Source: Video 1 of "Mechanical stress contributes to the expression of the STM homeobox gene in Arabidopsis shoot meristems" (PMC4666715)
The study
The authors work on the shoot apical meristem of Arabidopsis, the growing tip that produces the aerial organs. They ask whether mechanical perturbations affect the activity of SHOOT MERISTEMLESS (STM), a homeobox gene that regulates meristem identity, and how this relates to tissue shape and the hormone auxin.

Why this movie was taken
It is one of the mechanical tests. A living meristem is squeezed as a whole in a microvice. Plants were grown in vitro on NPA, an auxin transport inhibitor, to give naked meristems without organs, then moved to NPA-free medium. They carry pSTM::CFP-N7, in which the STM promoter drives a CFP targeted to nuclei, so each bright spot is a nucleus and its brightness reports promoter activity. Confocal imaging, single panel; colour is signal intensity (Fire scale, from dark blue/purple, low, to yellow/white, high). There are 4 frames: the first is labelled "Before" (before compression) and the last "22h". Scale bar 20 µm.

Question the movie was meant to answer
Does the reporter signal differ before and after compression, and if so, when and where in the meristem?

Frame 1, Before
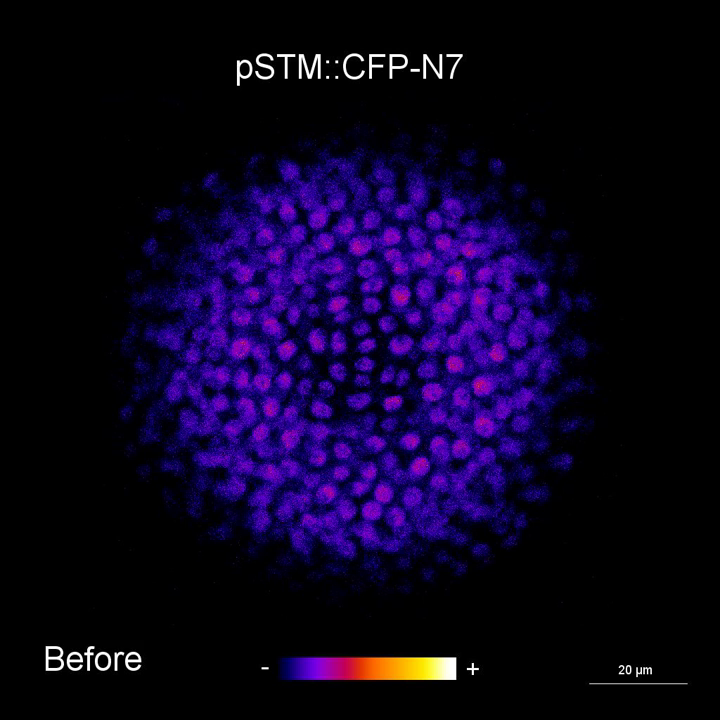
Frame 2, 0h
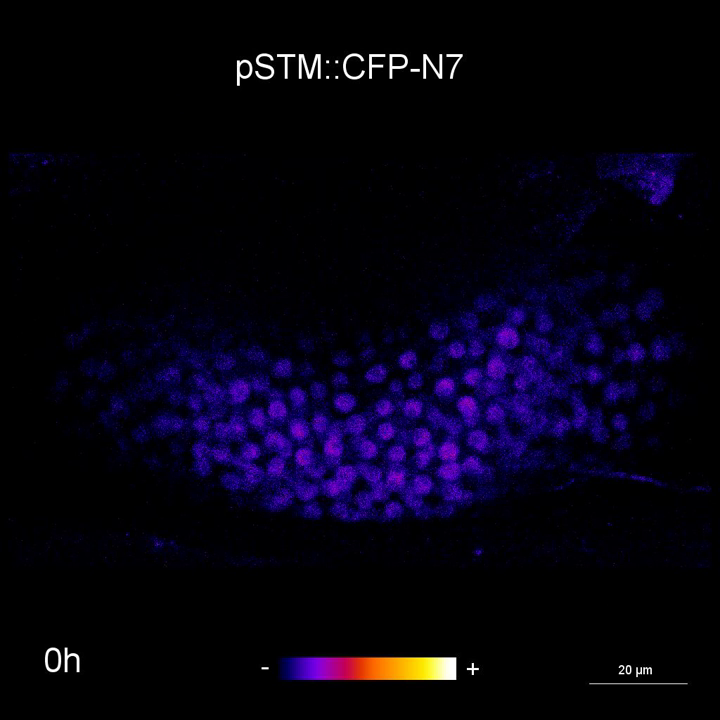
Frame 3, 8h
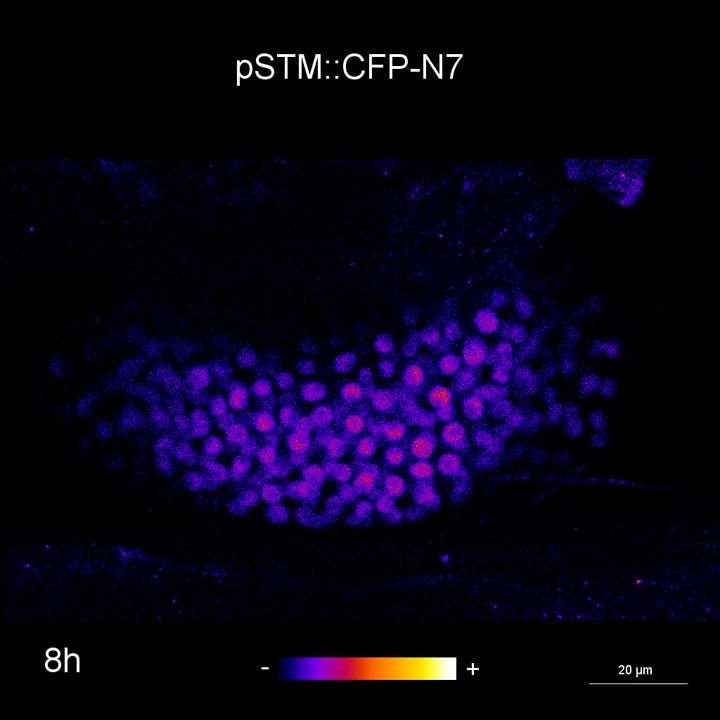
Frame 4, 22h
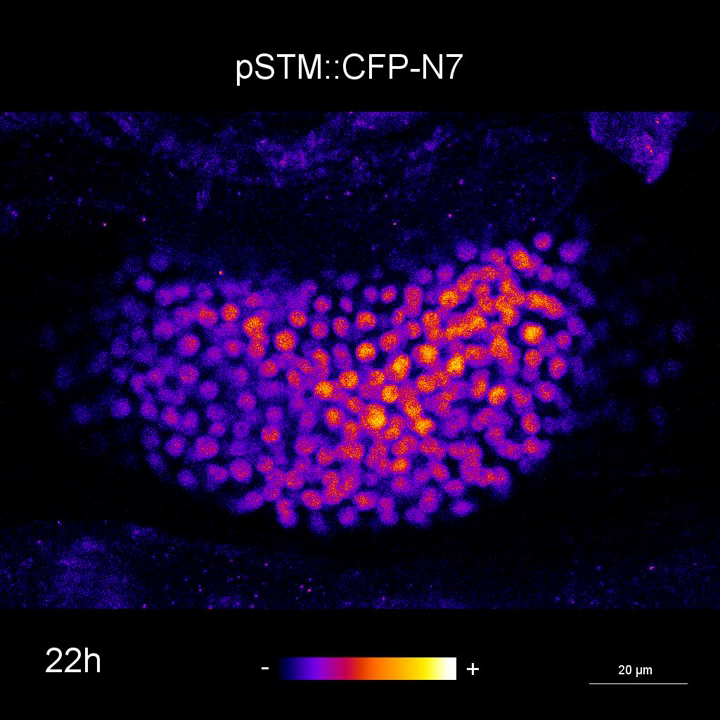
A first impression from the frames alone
STM reporter rises late across most of the squeezed flank, and the gain speeds up after 8h. Seen: no increase at 0h, about a quarter gain by 8h, then nearly a doubling by 22h, so the average rate of gain is higher in the second interval. The tissue expanded over the same period, which should dilute CFP. Known: CFP synthesis and maturation delay the readout. Inference: reporter synthesis probably rose, and the later speed-up may mean slow engagement of the promoter, positive feedback, or a second input such as auxin transport recovering after NPA removal, rather than one immediate mechanical trigger. Three compressed time points and unequal optics leave the kinetics uncertain.

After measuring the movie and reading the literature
Meristem gene reporter brightens late after squeezing
In one squeezed plant growing tip, a reporter for the meristem gene STM first dims, is back near its starting level by 8 hours and is about twice as bright by 22 hours, but whether the rise really speeds up after 8 hours cannot be told, because unlabelled material in the same images brightens too.

The tests that would decide this, a constitutive nuclear marker and a mock-mounted meristem, do not exist in the movies. Following single nuclei from 8h to 22h was tried and failed: 65 of 118 paired, with about 50 expected by chance. What follows concerns one meristem.

The late rise is there. After converting the Fire colours to display values, the mean nucleus was 35.9 before compression, 25.5 at 0h, 37.9 at 8h and 74.5 at 22h. The first reader's 'no increase at 0h' hides a 29% dip, so 8h is only 6% above the uncompressed state. Between 0h and 8h, where pairing works, 78 of 92 nuclei brightened, but only 6 of 13 at the far right. At 22h the middle to right is brightest, as reported.

The speed-up is undetermined. The absolute slope rises from 1.55 to 2.6 per hour, while the proportional rate is 0.049 and then 0.048. Against my reading, rates among fixed sets of the brightest nuclei lean towards a speed-up once the published colour floor of 30 is restored, and 34 of 54 chained spots do so even proportionally, though that chain is weak. In the other direction, an unlabelled-looking fragment also brightens more in the second interval, 1.16-fold then 1.64-fold, and dividing by it removes the speed-up; a cruder fragment measure restores it.

Optics therefore changed, but probably do not explain everything. The outermost 12 nuclei on each side stay dim through 22h. This is limited support: they may lie deeper, they are not tracked, and nuclei just inside the right end do rise, from 18 to 50. The paper's n=8 compressions are stronger evidence. A second STM reporter appears between 24h and 48h after compression, and CFP is locally high at 19h and 30h after ablation.

Cause and mechanism are untested here. The authors already report the rise from about 8h, call it indirect and suggest hormones. DII-Venus rises by 8h after compression, yet STM is induced after ablation in pin1-6 without it. The one uncompressed NPA-release series opened shows no general rise by 24h, but one of two solvent controls brightens. Feedback between STM and CUC1 is known elsewhere.

The rise is published. The remaining claim, acceleration after 8h, cannot be told from these four frames.

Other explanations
1. Changed optics or gain (contributes, about 65%; sole cause, about 15%). For: fragment and background brighten; dividing the mean nuclear rise by the matched fragment gives x1.29 then x1.20, so no speed-up. Against: the cruder fragment measure gives x0.97 then x1.42, restoring it; the rise is patterned. The fragment may itself change through wounding or focus.
2. Proportional accumulation or CFP maturation with no change of kinetics (about 45%). For: equal proportional rates over all nuclei. Against: floor-restored top-N rates at all three N, and 34 of 54 (39 of 54 floor-restored) chained spots, lean faster.
3. Changed sampling: 118 nuclei become 205 as more flank comes into view. Against as full cause: fixed top-N sets still rise about twofold or more.
4. Auxin or NPA release as a needed second input (about 20%). For: DII-Venus rises 4-8h after compression in the paper's account (n=10) and panel. Against: the one uncompressed NPA-release series opened shows no general rise over 24h; STM is still induced after ablation in pin1-6 without DII (paper n=10; 2 series shown, clearest at 42h or later), though that is ablation, not compression.
5. STM positive feedback (about 15%). Known elsewhere; untested here.
6. Variation in unsqueezed meristems. Water controls lose about 25% over 24h (Fig. 5H), but 1 of the 2 solvent controls shown in Fig. 5J brightens.

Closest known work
PMC4666715 (source, opened) is nearest: same movie, same late rise, same proposal of an indirect route with auxin as candidate. Left as new: only the claim that the rate rises after 8h, which is not established. PMC5992597 (opened): STM-CUC1 positive feedback and possible STM autoregulation, citing the source for mechanical forces at boundaries; no compression. PMC4939941 (opened by keyword; abstract): axillary STM maintenance depends on an auxin minimum; the keyword search found only a citation of the source. PMC9087721 and PMC6307885 (not opened): axillary meristem formation, no mechanical kinetics in the openings seen.

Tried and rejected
Tracking nuclei from 8h to 22h: run and rejected, 65 pairs against about 50 by chance. Fragment as calibration: two measures give opposite corrected kinetics. My earlier statement that end nuclei simply do not rise: narrowed, because x 540-620 rises at 22h and the weak pairing has 13 of 13 right-end nuclei up. More nuclei in view as the whole cause: rejected by fixed top-N sets. Video 3 for the same kinetics: no 8h frame. Literature searches found only the source for STM after microvice compression.

